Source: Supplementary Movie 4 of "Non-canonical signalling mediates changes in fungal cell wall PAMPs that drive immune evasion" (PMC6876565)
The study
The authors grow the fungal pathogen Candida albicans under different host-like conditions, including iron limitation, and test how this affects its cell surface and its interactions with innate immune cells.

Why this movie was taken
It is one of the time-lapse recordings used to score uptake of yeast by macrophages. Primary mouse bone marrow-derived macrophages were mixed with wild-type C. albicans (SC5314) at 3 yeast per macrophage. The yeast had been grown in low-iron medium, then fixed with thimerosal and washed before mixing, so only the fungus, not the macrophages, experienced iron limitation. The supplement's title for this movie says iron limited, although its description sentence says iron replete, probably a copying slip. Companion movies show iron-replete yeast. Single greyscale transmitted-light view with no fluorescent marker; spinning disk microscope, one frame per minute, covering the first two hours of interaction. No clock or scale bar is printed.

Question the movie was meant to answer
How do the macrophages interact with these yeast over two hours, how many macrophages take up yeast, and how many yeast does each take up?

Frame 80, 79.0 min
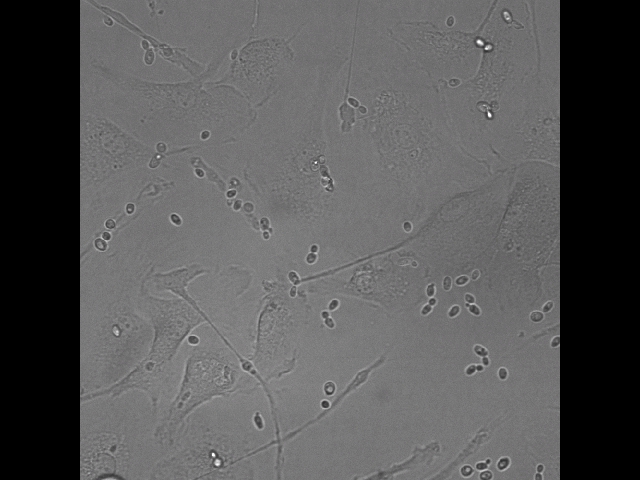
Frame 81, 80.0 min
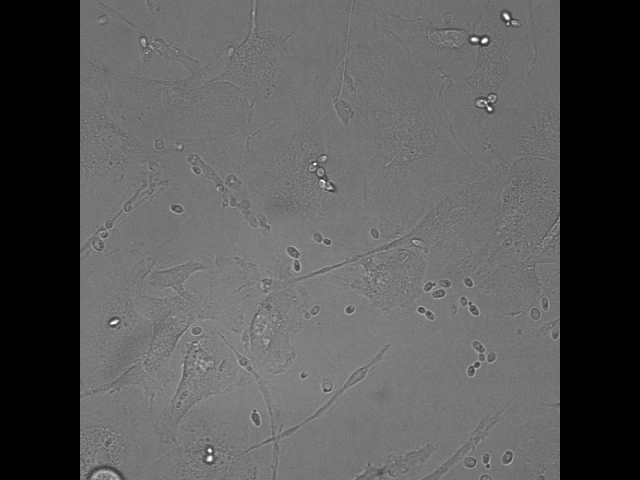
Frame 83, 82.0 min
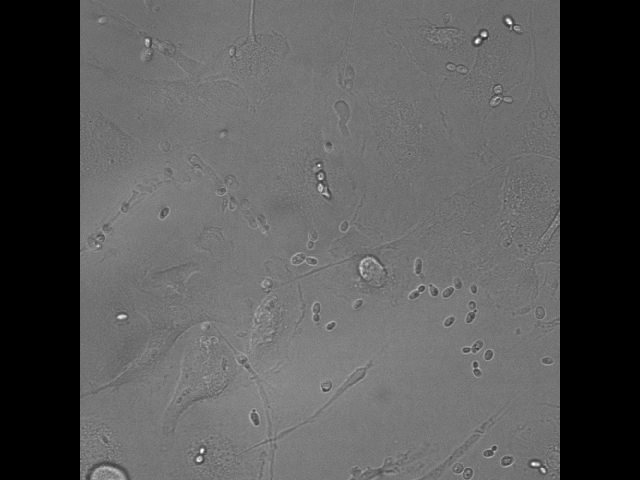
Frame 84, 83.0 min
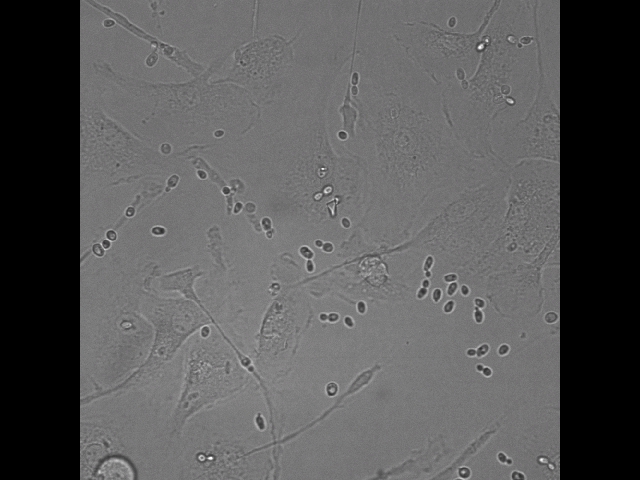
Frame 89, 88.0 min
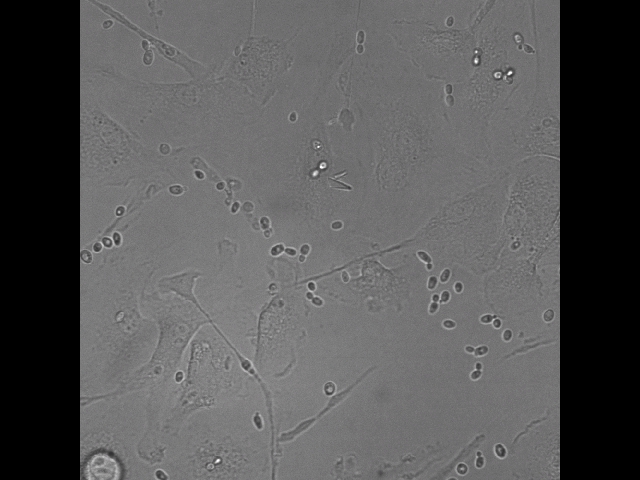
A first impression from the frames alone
The small budded yeast becomes centred on the thin process like a swelling within it, a possible uptake site outside any cell body. Until about 57–64 min this yeast lies beside or at the edge of the process. From about 68 min it sits on the process axis, with the process continuous at both ends and widened next to it (clear at 72, 79, 83, 88 and 96 min). It then stays in line as the process bows and later straightens, whereas the elongated yeast close by does not follow. The notes treat it as surface cargo and leave it out of the uptake candidates. Inference: a thin process may wrap a yeast about as wide as, or wider than, itself. A yeast stuck on the top midline, or a process pressed around it, would look similar.

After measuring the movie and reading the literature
Yeast docks mid-shaft on macrophage arm, perhaps wrapped
One budding yeast docks on the shaft of a macrophage's thread-like arm, stays locked in line for almost an hour while sliding along it, and in the last quarter hour a tapered outline like a sleeve appears around it, which may be, but is not proven to be, the start of engulfment far from the cell body.

A thread-like macrophage process runs from a fan-shaped end to a cell body that leaves the bottom of the field. From frame 44 to 67 a small budded yeast wanders beside it, tumbling and changing focus. At frame 68 it docks and is in line in all 54 remaining frames. Its axis turns with the process, and it slides nearly 50 px along it in frames 90-100. The elongated yeast that the process touched earlier is left behind, stuck to the dish. The observation is real, starting two frames later than stated.

Whether this is uptake cannot be settled. There is no membrane marker, no stack and no stain for external yeast. The obvious substitute, average brightness of the optical rim, falls from 0.95 of a reference yeast at 84-98 to about 0.5 from 106, but it is unspecific: it was already 0.73 just after docking, and a yeast riding on the left-hand process reads 0.53-0.66. The fall is also one-sided.

The shape of the rim is more telling. The left-hand rider has a closed ring, with at most 1 of 12 sectors missing in 6 frames. The target in 113-121 lacks 2-4 of 12 sectors in all 9 frames, and its outer outline stops pinching at the neck and tapers smoothly over mother and bud onto the process. I read this as a partial cup or sleeve begun on the shaft and unfinished at the end, slightly more likely than not. A veil lying beside a wholly external yeast is the main rival. At 68-98, which is most of what the first reader cited, the evidence favours attachment.

Docking itself repeats once: in Movie 1, with iron-replete yeast, a pair forms a spindle-like swelling on a thin process from about frame 30 to 121 and drifts along it. Thus two lasting docking events were seen in four movies, one in each yeast condition; this says nothing about rates. The sleeve was seen in one event only.

The source paper reports uptake totals and not where on the cell uptake starts. The nearest opened work shows microglia engulfing dying neurons at branch tips and carrying them to the body; macrophage filopodia holding bacteria until a lamellipodium arrives is also known. Ten searches found no mid-shaft uptake of yeast, but the search covers titles and abstracts only. This is at most a new case of a known kind, and needs membrane dye, z-stacks and an external-yeast stain.

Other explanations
1) Firm external attachment and surface sliding throughout, with a thin veil or splayed process lying under or beside the yeast late on (about 37%). For: full rim at 84-98; one-sided loss; faint sheet to the right at 117-121; another process-riding yeast has a similarly low average rim without any sleeve. Against: tapered outline over mother and bud. 2) Height or focus difference of this yeast (about 6%). For: rim value is focus-dependent (0.38 in blurred frame 76) and was already 0.73 just after docking. Against: sharp reference in late frames, and height does not explain the tapered outline. 3) Chance overlap or sticking to the dish (about 2%). Against: 54 of 54 frames in line while the process moves; the upper-centre yeast pair shows that chance alignment is brief (in line at 84 and 89, off at 86 and 92).

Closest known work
Nearest, opened: PMC9674339. Zebrafish microglia engulf apoptotic neurons by a 'branch-mediated' mode: phagosomes form at the tip of extensions averaging 20 um and move to the cell body. Same: uptake on a thin extension away from the soma, then transport. Differs: tip not shaft, neuron not yeast, in vivo, membrane-labelled. PMC3791455, opened: macrophage filopodia hold E. coli until a lamellipodium protrudes under it. Same: hold then local protrusion; differs: small bacterium, surface-bound. PMC2820528, opened: fungipods, yeast-induced protrusions of dendritic cells and immature macrophages, rarely with C. albicans; differs: a new protrusion, not an existing shaft. PMC3305454, passages only: stages of C. albicans uptake; nothing on shaft uptake in what was returned. PMC2518865, abstract only: HPV particles travel along filopodia and retraction fibres. Left as new: a possible mid-shaft start of yeast uptake in a bone-marrow macrophage, from one event.

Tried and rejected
Average rim brightness as proof of enclosure: rejected after a check, because a process-riding yeast (0.53-0.66) and two other yeasts (0.55-0.58) come near the target's 0.53; my first claim that the target sits in the lowest 1% held only for darker detections. My first statement that yeasts on the left-hand process keep bright rims was too strong: the ring is closed but dimmer. Uptake as early as 68-96: rejected, rim as in free yeast at 84-98. Flare of the process beside the yeast as proof: rejected, present with full rim. The dark inclusion used as an ingested yeast is weak: the search landed on different spots, giving 0.75-0.87 in two frames and 0.20-0.23 in three, so I no longer rely on it. Movie 1 rim brightness: not usable. First control population gave NaN medians and was redone.

